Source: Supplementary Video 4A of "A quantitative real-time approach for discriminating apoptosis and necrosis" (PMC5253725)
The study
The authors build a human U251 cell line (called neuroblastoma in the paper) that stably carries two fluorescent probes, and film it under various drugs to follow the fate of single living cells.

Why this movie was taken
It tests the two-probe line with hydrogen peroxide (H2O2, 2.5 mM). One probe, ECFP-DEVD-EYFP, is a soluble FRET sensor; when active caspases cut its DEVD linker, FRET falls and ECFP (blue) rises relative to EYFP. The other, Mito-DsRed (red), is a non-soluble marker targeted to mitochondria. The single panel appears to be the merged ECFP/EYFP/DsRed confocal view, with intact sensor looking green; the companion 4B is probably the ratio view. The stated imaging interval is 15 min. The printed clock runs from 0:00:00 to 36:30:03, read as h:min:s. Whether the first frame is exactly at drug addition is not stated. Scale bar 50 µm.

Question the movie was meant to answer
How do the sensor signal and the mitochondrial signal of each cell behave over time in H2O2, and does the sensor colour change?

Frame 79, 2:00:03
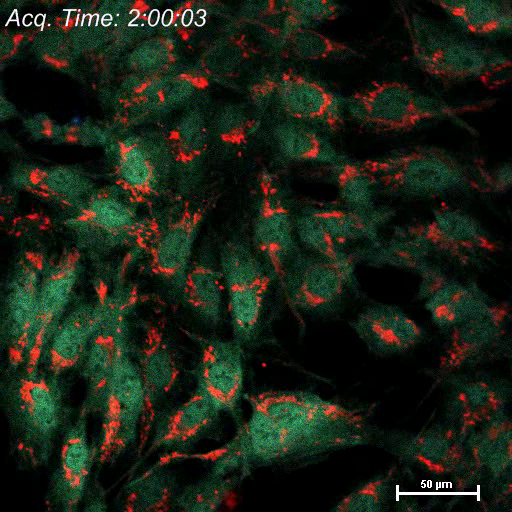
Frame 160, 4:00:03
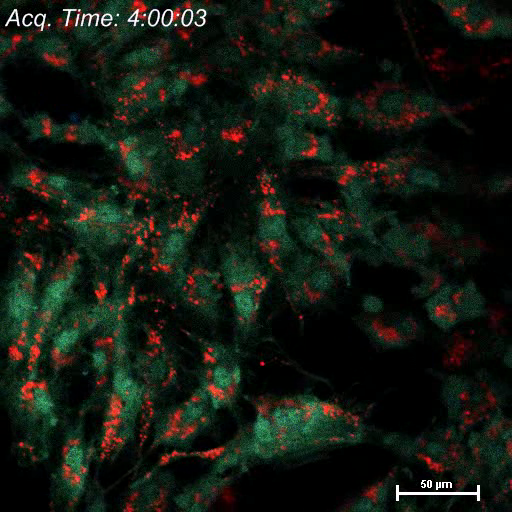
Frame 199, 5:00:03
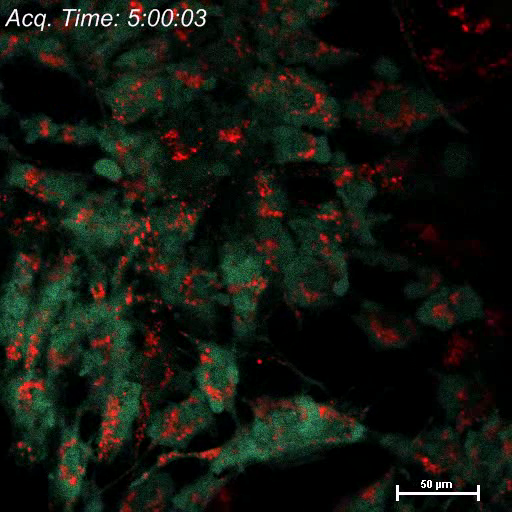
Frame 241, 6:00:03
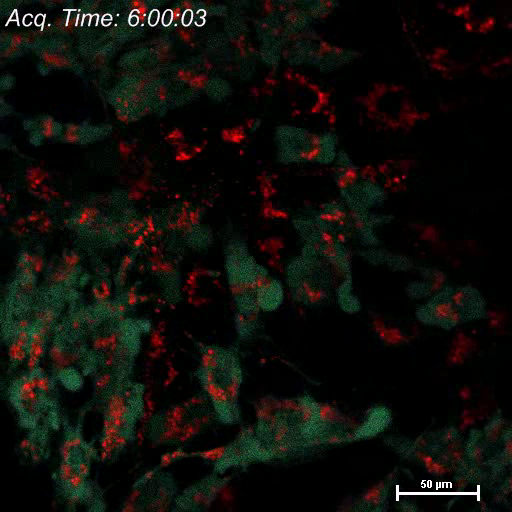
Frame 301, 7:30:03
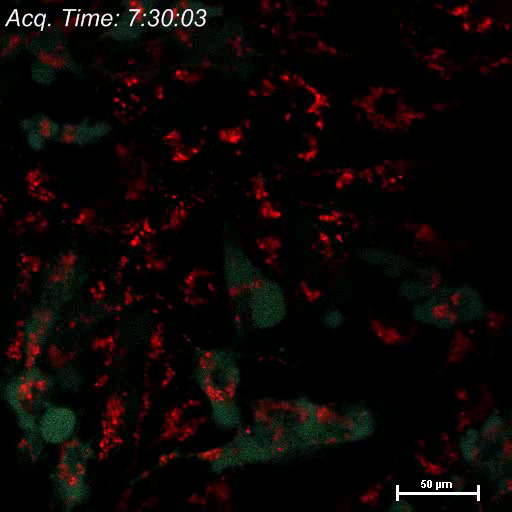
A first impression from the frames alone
Near-synchronous pre-lytic switch at 4-5 h, followed by membrane failure spread over many hours. Seen: between about 4:00 and 5:00 many cells change together. Shrunken, sensor-bright nuclei blend into the cytoplasm, cytoplasm that looked thin fills out again, mitochondrial beads become coarser, and rounded mitochondria-free blebs appear. Sensor loss itself is then staggered from about 3:30 to beyond 9:30. Inference: peroxide may push the population through a common early commitment step, such as ATP or ion-pump failure, while a more variable second step, such as membrane repair or lesion size, sets when each cell empties. A common focal shift could mimic part of the synchrony.

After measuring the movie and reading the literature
Peroxide-treated nuclei dim together, cells empty separately
In one field of human U251 cells in hydrogen peroxide, 22 of 29 traced cells lost their bright, shrunken-nucleus look within the same hour (4-5 h), blebs then appeared, and each cell lost its soluble protein at its own time afterwards.

What could not be tested comes first: there is no second peroxide field, no z-stack and no readout of ATP, ions, volume or membrane repair. The cause of what follows is inference.

The timing claim holds. In 2.5 mM peroxide the U251 cytoplasm thins and the nuclei contract for about 3.5 h, so the soluble sensor stands out in the nucleus. In 29 traced cells the nuclear/cytoplasmic ratio then collapses at 4.4 h with an SD of 0.36 h; 22 of 29 cells do so between 4 and 5 h. Sensor loss comes after this in 29 of 29, by more than an hour in 26, and is more scattered: 6.3 h, SD 1.0 h. The difference survived all 11 settings, though the switch SD reached 0.58 h with the tightest ring. An unpicked measure shows the same rise and fall; CCCP does not. New bright patches poor in mitochondria, including blebs, go from 0 at 3.5 h to 17 at 5 h.

The description needs narrowing. The cytoplasm brightens in only 12 of 29 cells from 4 to 5 h; the ratio falls mainly because nuclei dim, in 29 of 29. 'Refilling' is thus mostly relative. Mitochondrial coarsening is slight and confounded by dimming.

A common focal shift is unlikely: a thin process, a red speck and an already emptied cell stay sharp or unchanged through 5.5 h. Local lifting remains possible.

The best reading is oncosis after a pre-lethal contraction. That swelling and blebs precede rupture under oxidative stress is established, and in peroxide-killed cells permeabilization is known to be a separate step downstream of swelling. The movie adds timing per cell. It does not show two controls: switch and loss times correlate (rho 0.41), their variances simply add, and the near-zero correlation of switch time with delay has a wide interval (-0.43 to 0.36). Two cells show no resolvable delay. One shared drug addition may explain the synchrony.

The paper reports probe loss from 4 h without colour change. Its printed stills skip the switch, and its other peroxide data are snapshots or cytometry. This is a modest new case of a known kind.

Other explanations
1. Common focal shift (about 8% as main cause). Against: a thin process keeps its width (3-6 px) through 3-5.5 h with peak height broadly kept; a red speck keeps a spot SD of 1.3-1.5 px through 5.5 h; an emptied cell (430,60) has red patch correlation 0.98-0.99 from 3.5 to 5.5 h while filled cells dip at 3.5-4 h (big cell 0.75, cell 68 0.92, cell 322 0.93). For: one other low-sensor cell (455,350) also dipped to 0.88 at that step, though it was itself emptying (green 18 to 5); some perinuclear mitochondria blur at 4.5-5 h while neighbours in the same cell stay sharp. Not settled without a z-stack.

2. Loss of nuclear protein retention or nuclear-envelope leak without much swelling (about 25% as a contributor). For: nuclei dim in 29 of 29 while rings brighten in only 12 of 29. Against: blebs and wider outlines need more.

3. Slow leak already under way (about 20% as a contributor): would also give falling brightness in 29 of 29. Against: brightness then steps to near zero hours later in most cells.

4. Bleaching or display scaling (under 3%): would not raise and then lower a within-cell ratio; CCCP shows no such rise and fall.

5. Apoptosis: disfavoured; no colour shift, unlike the CCCP cells.

6. Cell selection: clear nuclei were picked at 3 h, so the earliest deaths are under-represented; the unpicked measure has the same time course.

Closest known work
Nearest, opened: PMC10657445, NINJ1 is activated by cell swelling. Same: H2O2-induced necrosis involves oncosis, and permeabilization is a separable later step downstream of swelling. Differs: mainly MEFs and population assays in the passages read; no per-cell comparison of switch and loss spread seen. Left as new: the timing in 29 cells of one field, and the nuclear/cytoplasmic sensor ratio as a visible marker before loss.

PMC3513597 (opened), TRPM4 review: ATP depletion or oxidative stress leads to Na+ influx, swelling, blebbing, rupture. Same sequence; no single-cell timing in the passages read.

PMC4372376 (opened), holographic imaging of oncosis under plumbagin: swelling and blebs with intact membrane. It lists nuclear dilatation; here nuclei first shrink.

PMC8299559, PMC10576435, PMC7835517 (openings only) and PMC10987646 (opening only): reviews of necrotic volume increase, and NINJ1 in ferroptosis.

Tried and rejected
General cytoplasmic refilling: rejected as a population claim, 12 of 29 rings rose from 4 to 5 h. Whole-tile sharpness by LoG scale drifted smoothly with no isolated 4-5 h event. Unregistered image correlations dipped at 4.5-5 h, but this matched a 3.3 px stage drift. Position gradient across the field: weak (rho -0.36, p=0.058 for switch; -0.21, p=0.27 for loss). Brighter cells at 3 h lose sensor later (rho 0.49, p=0.008): unexplained, and it may bias loss time by expression level. With the tightest ring (12-20 px) switch SD widens to 0.52-0.58 h. The new-patch detector also fires at 2 h (2 patches), before any blebs were seen, so small counts are near its false rate. 4B not counted as a repeat.

